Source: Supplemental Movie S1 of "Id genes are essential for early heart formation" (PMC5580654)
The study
The authors use mouse and human embryonic stem cells, frog embryos and mouse embryos to look for genes that control whether early progenitors (mesendoderm) become heart-forming mesoderm or endoderm. In the mouse cell assay, cells are grown with Activin A, dissociated on day 3, plated with siRNAs and followed to day 6.

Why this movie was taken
It is one of two movies (S1 and S2) cited for the mouse cell assay, where siRNAs against the receptor Acvr1b or against Smad2, or microRNA mimics, are given on day 3. The file does not name the treatment; this one is probably the control siRNA, but that is unsure. Left: transmitted light. Right: fluorescence of the same field. Green is most likely Kdr-eGFP, a mesoderm reporter. Red is probably an endoderm marker; the paper describes red only as Foxa2 antibody staining in fixed cells, so the live red label is not confirmed. Frame interval and scale are not given.

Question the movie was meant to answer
Which marker colours appear in these cultured cells over time, when, and in what proportion?

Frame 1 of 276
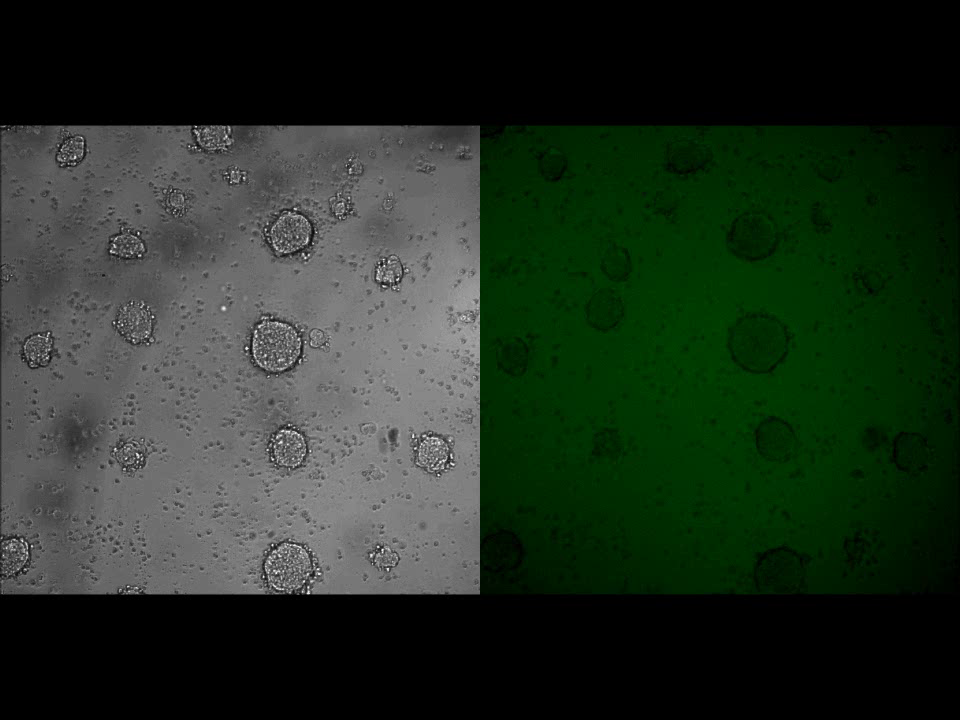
These are mouse embryonic stem cells being steered by Activin A toward mesendoderm, the early progenitor that can become either heart-forming mesoderm or endoderm. Activin binds type II receptors, which activate the type I receptor Acvr1b; this phosphorylates Smad2, which enters the nucleus with Smad4 to switch on target genes. In other mouse stem cell protocols, more Activin is used to make endoderm, and less Activin plus Bmp4 to make mesoderm [PMC8277579]. The experiment lowers Acvr1b or Smad2 to ask whether this shifts the choice; this movie is probably the control. Kdr-eGFP most likely reports mesoderm, because Kdr encodes a VEGF receptor made by cardiovascular progenitors. The second label may report endoderm, but that is unconfirmed.

At the start, the cells sit in compact, mostly rounded aggregates of varied size, like embryoid bodies, among many scattered single cells and fragments. Tight cohesion, probably through cadherins, gives the larger aggregates their smooth outlines, while loose, rounded cells cling to their edges and may be joining, leaving or dying. No cell shows Kdr-eGFP above background: the aggregates look darker than the diffuse glow around them, which is probably medium fluorescence. The population therefore has no detectable mesoderm reporter yet, although a silent reporter cannot show whether the cells are already mesendoderm. The second label's channel is blank, without even medium glow, so it is probably not being recorded and says nothing about endoderm.

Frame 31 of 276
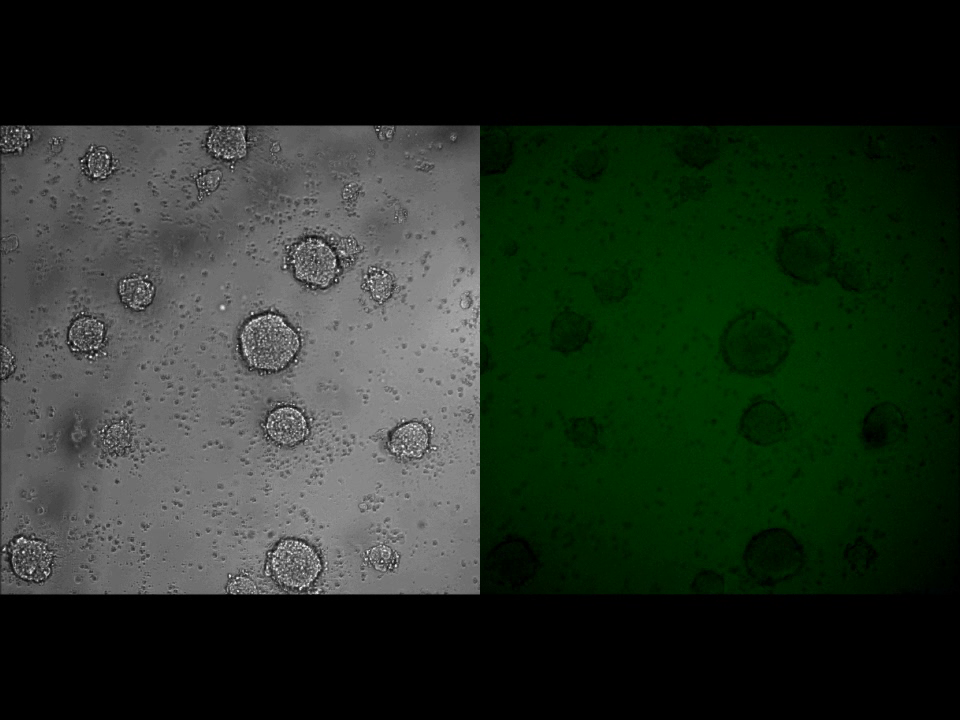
The aggregates are growing and joining while Kdr-eGFP stays undetectable. The small cluster beside the largest aggregate touches it, then can no longer be seen as a separate body, so it has probably been absorbed, though it could be hidden beneath. Later another loose cluster reaches the upper large aggregate and stays against it, still distinct. The largest aggregate widens by roughly a tenth, probably from cell division plus captured cells. In other embryonic stem cell cultures, E-cadherin drives such aggregation [PMC2944850], and cortical tension then rounds the body; here a ragged aggregate at the right becomes smoother, consistent with that compaction.

Whole aggregates shift in different directions while many scattered cells keep their places, so the aggregates are probably floating or weakly attached and carried by medium flow. No aggregate rises above the background, so reaggregation and growth precede any visible mesoderm reporter expression.

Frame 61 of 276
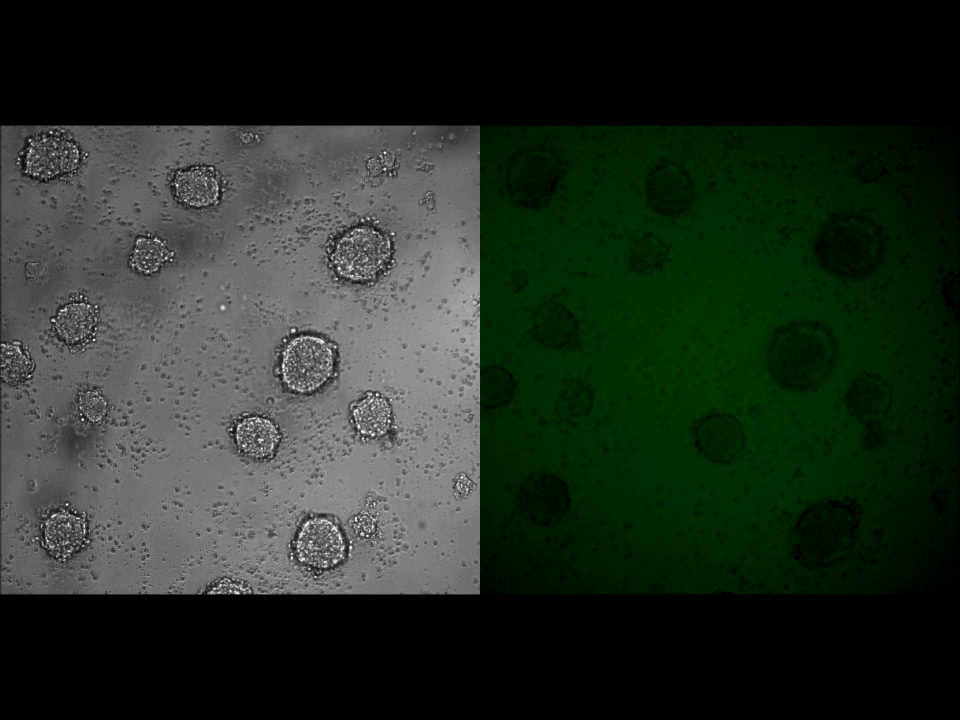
The aggregates are now growing mainly by fusing. The upper large aggregate takes in the loose cluster already against it, then a second, compact cluster touches it, flattens against its side and stops being a separate body, leaving one rounded aggregate roughly a sixth wider. Two neighbours near the upper left also meet and become a single, still slightly elongated body. This order, contact then flattening then rounding, fits cadherin adhesion enlarging the shared surface while cortical tension smooths the outline.

The largest aggregate, which captures no visible cluster, becomes rounder and widens by only a few percent. In a sphere that is still perhaps a tenth to a quarter more volume, so division probably continues, with compaction or cell loss possibly hiding part of it; the rounded cells around many rims could be shed, dying or newly attached.

Every aggregate remains darker than the medium, so Kdr-eGFP is not detectable. Fusion brings cells from separate clusters together before any visible mesoderm reporter, which probably changes their neighbours and local signals, though no fate effect can be seen yet.

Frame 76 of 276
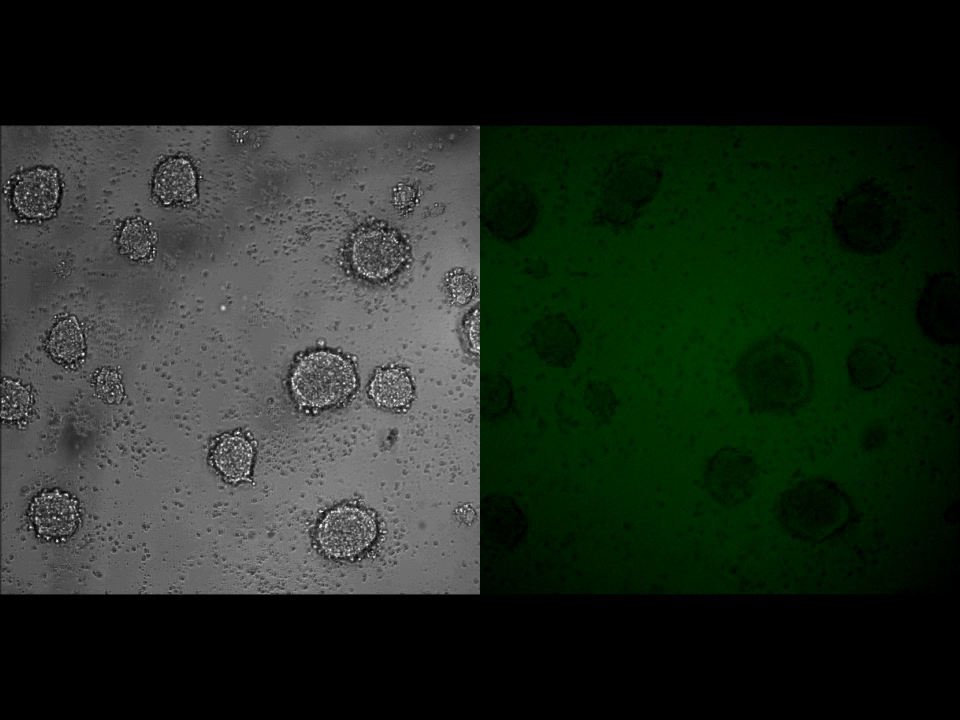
Aggregate fusion continues, still without visible Kdr-eGFP. The loose cluster beside the lowest large aggregate comes to lie against its flank, breaks up into rim cells and then disappears as a separate body, leaving one broader, oval aggregate; the lingering oval shape suggests adhesion has outpaced tension-driven rounding. The central aggregate widens by somewhat less than a tenth without visibly capturing a cluster, so division probably contributes, although rotation of a non-spherical body could look similar.

Contact alone does not guarantee fusion: in fluorescence, which does not appear exactly synchronous with transmitted light, the central aggregate and its neighbour seem to touch and then part. Brief contact probably leaves too little time for cadherin junctions to strengthen. That neighbour also moves off a dark clump that stays put, supporting weak attachment of the aggregate.

Every aggregate remains darker than the medium, so Kdr-eGFP is still undetectable and no mesoderm or endoderm proportion can yet be read.

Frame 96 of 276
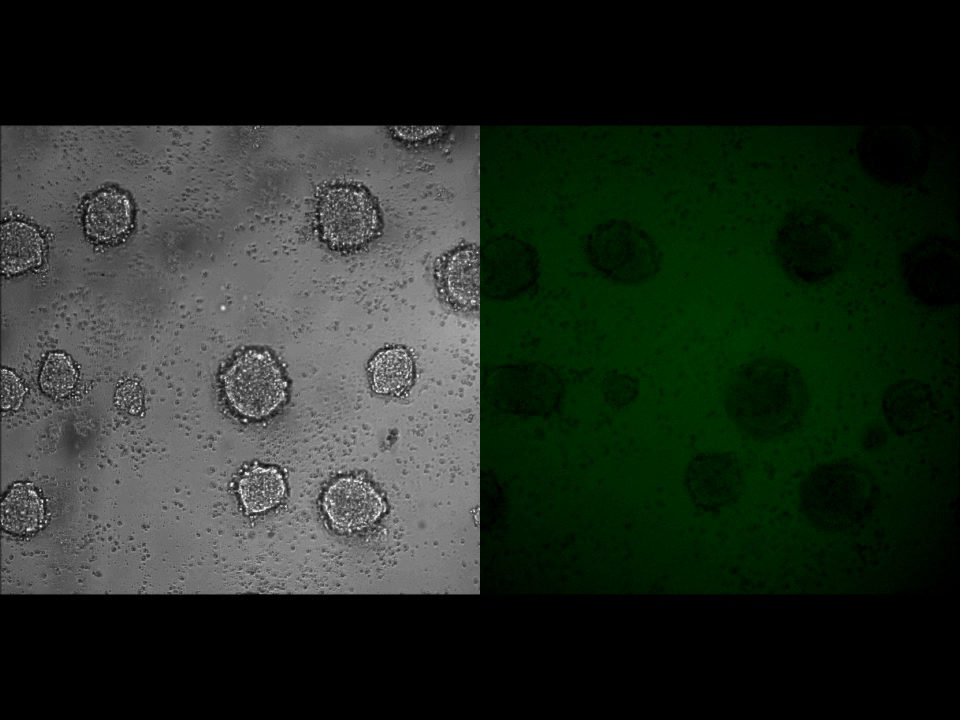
Fusion continues, and neighbouring aggregates now become single bodies while Kdr-eGFP stays undetectable. The two neighbours in the upper left touch, lose the notch between them to form an elongated body, then look nearly round. Adhesion probably closes the notch by enlarging the contact, and cortical tension may then round the whole; but in fluorescence the same body later looks elongated again, so part of the rounding is probably a long body turning end-on.

The upper-right large aggregate takes in a loose cluster differently: the cluster spreads as a ragged cap on its rim and merges without greatly distorting it. The cluster near the right-edge aggregate also disappears as that aggregate drifts into view, so it was probably captured.

In fluorescence, two left-edge aggregates join into one long body while transmitted light still shows them apart. Repeated matching of such events shows the fluorescence panel running about 5 to 10 frames ahead.

All aggregates remain darker than the medium, so even newly joined cells show no detectable Kdr-eGFP, and fusion has not triggered immediate visible expression.

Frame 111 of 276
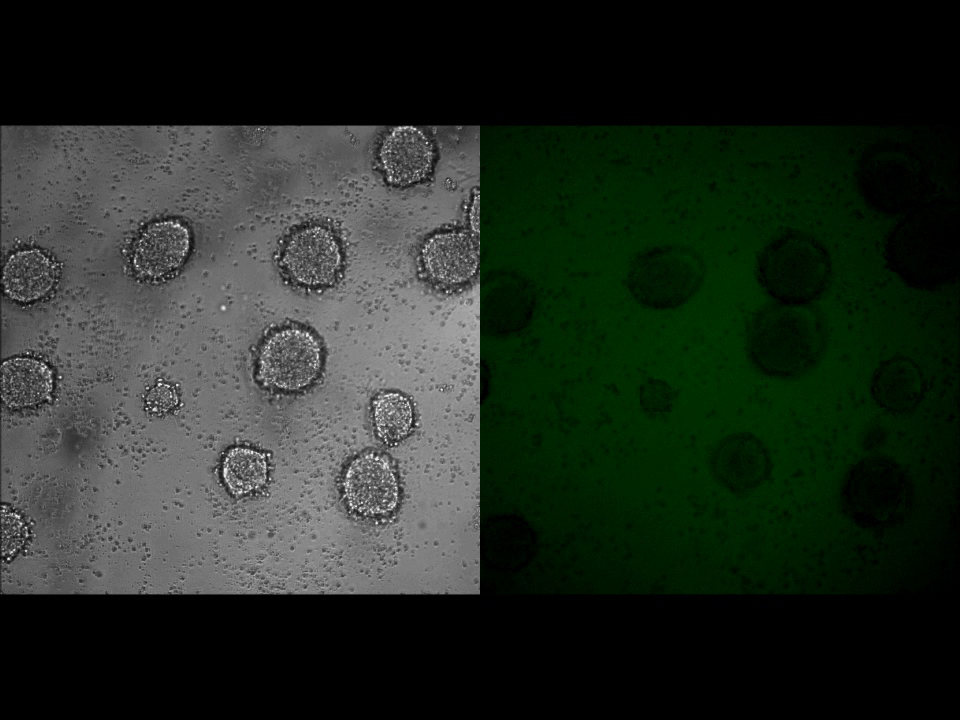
The aggregates keep fusing, and the early stages of one fusion can now be followed in transmitted light. The two left-edge aggregates meet and widen their contact until the notch between them fills, leaving one smooth oval. It then drifts partly out of view, so whether it rounds up cannot be judged. The fluorescence panel had already shown this pair joined, which strengthens the view that it runs ahead.

New partners are meeting: the right-edge aggregate touches another with a clear cleft between them, and in fluorescence the central aggregate presses against the large one above it while both keep their outlines. These contacts are probably too young for adhesion to have erased the boundary.

The upper-left aggregate looks elongated again without a visible capture, which fits a fused pair that has turned and is still longer than wide.

No aggregate rises above the medium glow. Cells are thus being brought together in fewer, larger bodies, with Kdr-eGFP still undetectable and no fate proportions to read.

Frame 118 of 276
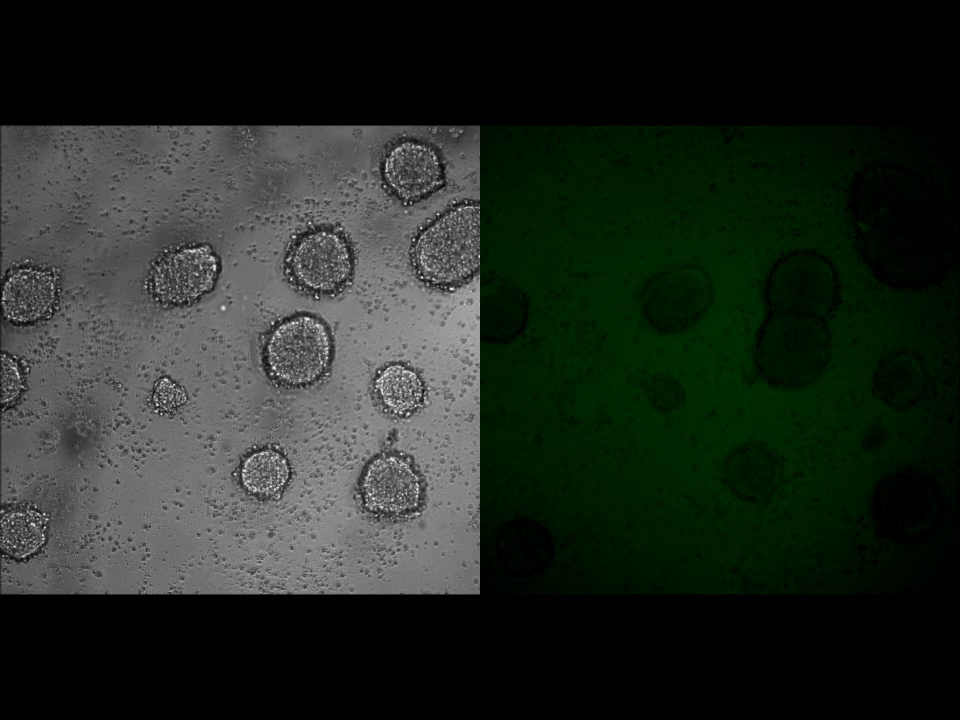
Fusion now erases boundaries between large aggregates, and the merged body at the upper right may hold the first reporter-positive cells. In transmitted light, the right-edge aggregate and its partner lose the cleft I described and become one smooth oval. In fluorescence, the two upper-right bodies become one large oval, while the central pair widens its contact into a peanut shape with a shallow waist. This is consistent with adhesion spreading the contact before tension can round the whole. The central pair is still separate in transmitted light, again suggesting that fluorescence runs ahead.

The small right-hand aggregate instead draws away from its lower neighbour and the dark clump that lay between them. The clump keeps its place, so it is stuck to the dish; it may have kept the two bodies from making a firm contact. The lowest middle aggregate becomes rounder, through compaction or rotation.

A point on the rim of the merged upper-right body and a few fainter ones inside it could be early Kdr-eGFP cells, but they are no brighter than the medium glow and are hard to distinguish from autofluorescence. No fate proportion can be read yet.

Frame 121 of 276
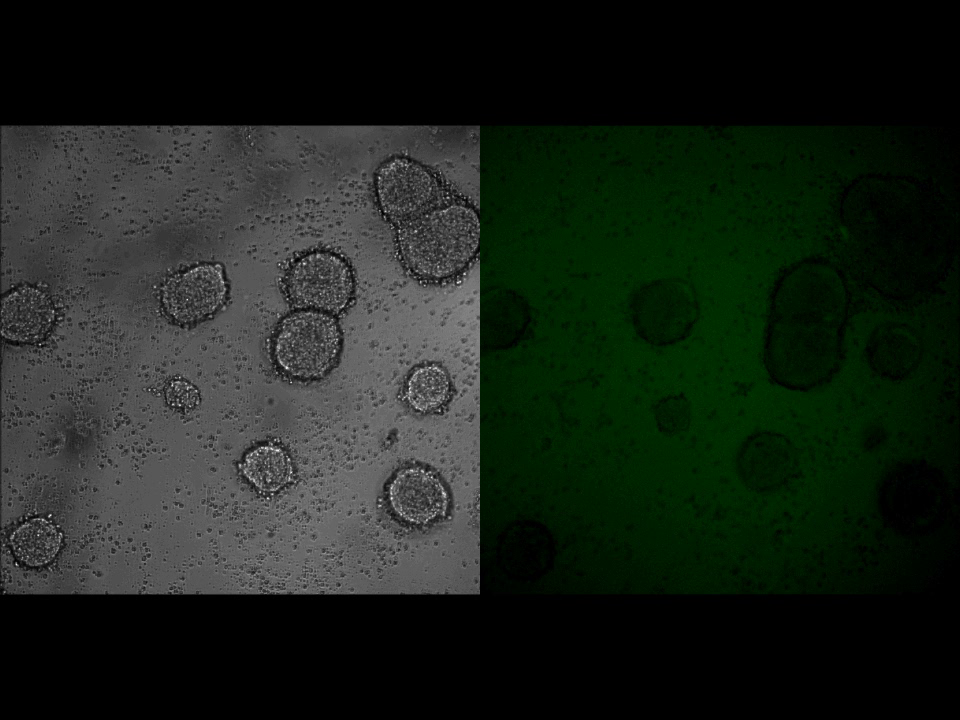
Two pairs of large aggregates enter fusion almost together. In transmitted light, the central pair and the upper-right pair now touch, each with a clear cleft at the join. In fluorescence, which still seems to run ahead, the central pair's shallow waist has filled, leaving a smooth, elongated body with a faint seam. Its outline has closed while its length remains, so adhesion is probably widening the contact faster than cortical tension, which must rearrange many cells, can round the whole. A smooth outline does not show that cells from the two partners have mixed.

Also in fluorescence, the upper-right body loses part of its sharp rim and becomes granular and ragged, the first hint that its outer cells are moving onto the dish.

The point at that body's edge brightens and now exceeds the surrounding glow, so it is a better candidate for early Kdr-eGFP, although a dying, autofluorescent cell would look similar. The aggregates otherwise stay darker than the medium, so no fate proportion can be read.

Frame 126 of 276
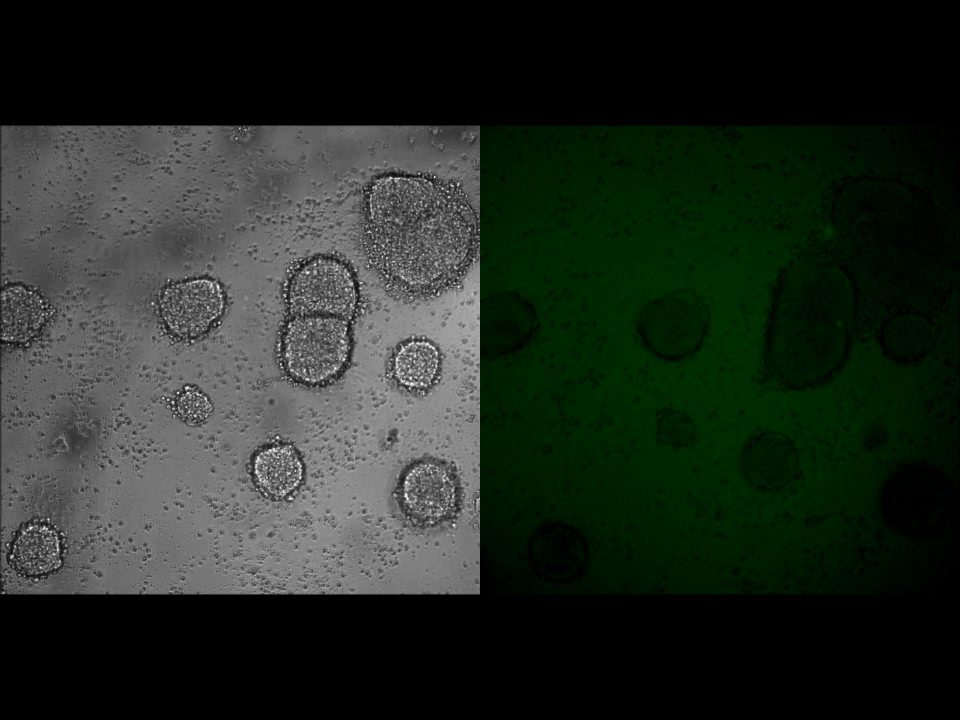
The two large pairs now behave differently: the central pair is still fusing, while the upper-right pair begins to spread. In transmitted light, the central pair widens its narrow neck almost to full width while barely shortening, and a straight seam still separates the partners. Adhesion is probably enlarging their contact before their cells rearrange, which fits the order inferred earlier. The upper-right pair loses most of its cleft, but its lower partner also loses its dark rim and gains a granular skirt in which single cells show. That is broadening onto the dish rather than rounding, and fluorescence already shows the skirt reaching the central pair.

The point at the upper-right body's edge brightens further, to well above the glow, and keeps its place on that rim as the body shifts, so it is probably an attached cell or small group. A second point appears beside the central pair's seam. Both could be early Kdr-eGFP expression, although dying, autofluorescent cells remain possible. Nearly all other cells stay dark, so any mesoderm reporter expression is rare.

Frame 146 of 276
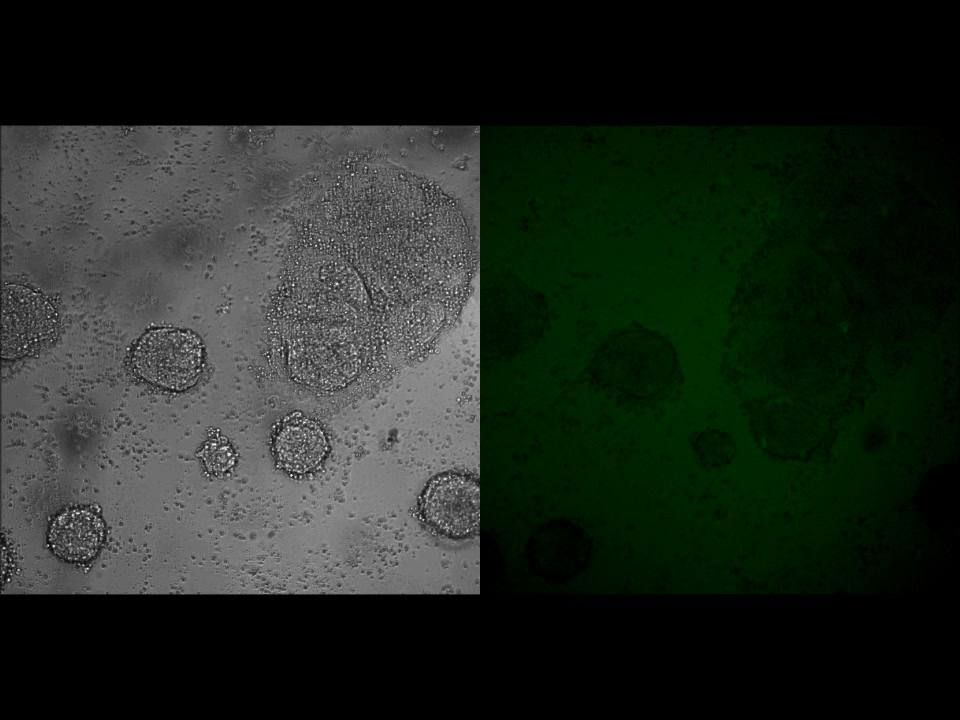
The aggregates switch from rounding up to spreading: the large ones flatten onto the dish and send cells outward. The upper-right body widens into a granular layer in which single cells show and the old outline fades, and a skirt of cells grows around the central pair. The two skirts meet, then engulf the small right-hand aggregate, which touches, flattens and remains as a low mound. Integrin adhesion to the dish is probably now outcompeting cell cohesion, like a drop wetting a surface. Weaker cadherin contacts could help, but in mouse gastrulation only mesoderm cells lose E-cadherin, while endoderm progenitors keep it [PMC8277579], so spreading alone does not tell which fate is forming.

Smaller aggregates remain mostly compact, although fluorescence, apparently still ahead, shows the lower middle one joining the sheet.

The rim point loosens into a small, dimmer patch of points that is drawn outward with the spreading edge, and the one at the central seam brightens, then dims, but stays. New points appear in the upper-right layer and along the lower middle aggregate. Persistence and growing number make a few Kdr-eGFP cells probable, but there is no widespread reporter signal when spreading begins.

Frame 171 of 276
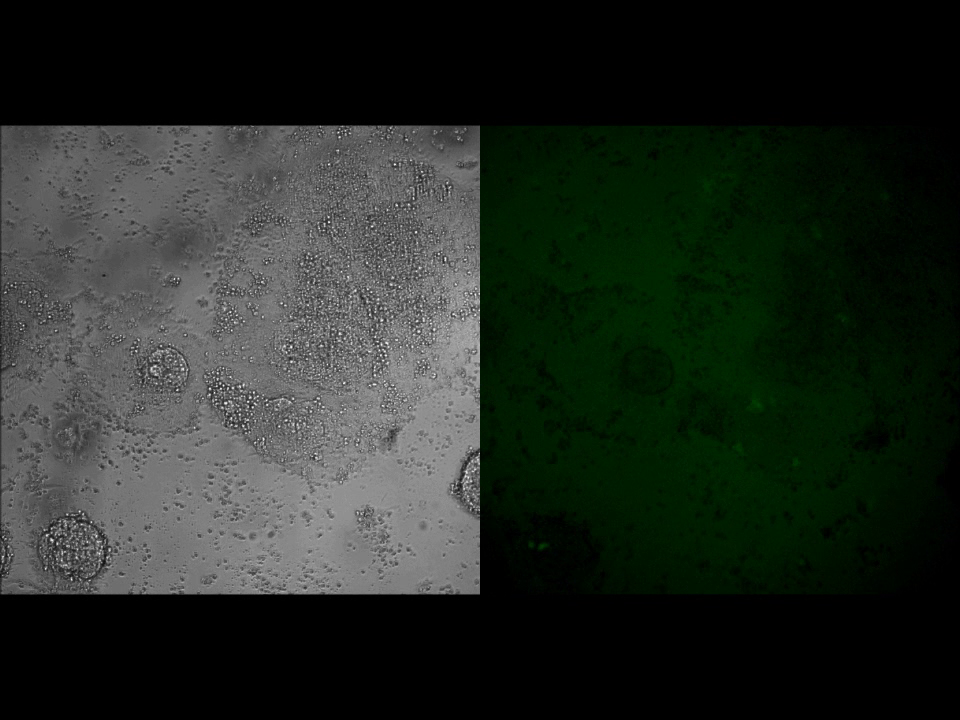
The aggregates are now collapsing into a shared adherent sheet, and Kdr-eGFP cells become more numerous. The lower middle aggregate meets the sheet, flattens and sends out its own skirt. The mid-left one spreads while keeping a small raised core, and the smallest then touches the sheet's edge and loosens into a wedge of rounded cells. Outer cells probably gain integrin traction first and pull the layer outward. Bright rounded cells become patchy over a smoother, flat layer; they may be dividing, dying or poorly attached.

A group of signal-positive cells brightens and persists near the junction with the lower middle aggregate, the older seam point and the loose patch near the upper edge of the sheet persist, and a few others are scattered in the sheet, so Kdr-eGFP expression is now likely. Two positive spots also appear in the still-compact lower-left aggregate, suggesting that full spreading is not required. The sheet's weaker darkness mainly reflects thinning, not widespread reporter expression. Positive cells remain a small minority: about seven distinct spots. The second label's channel stays blank.

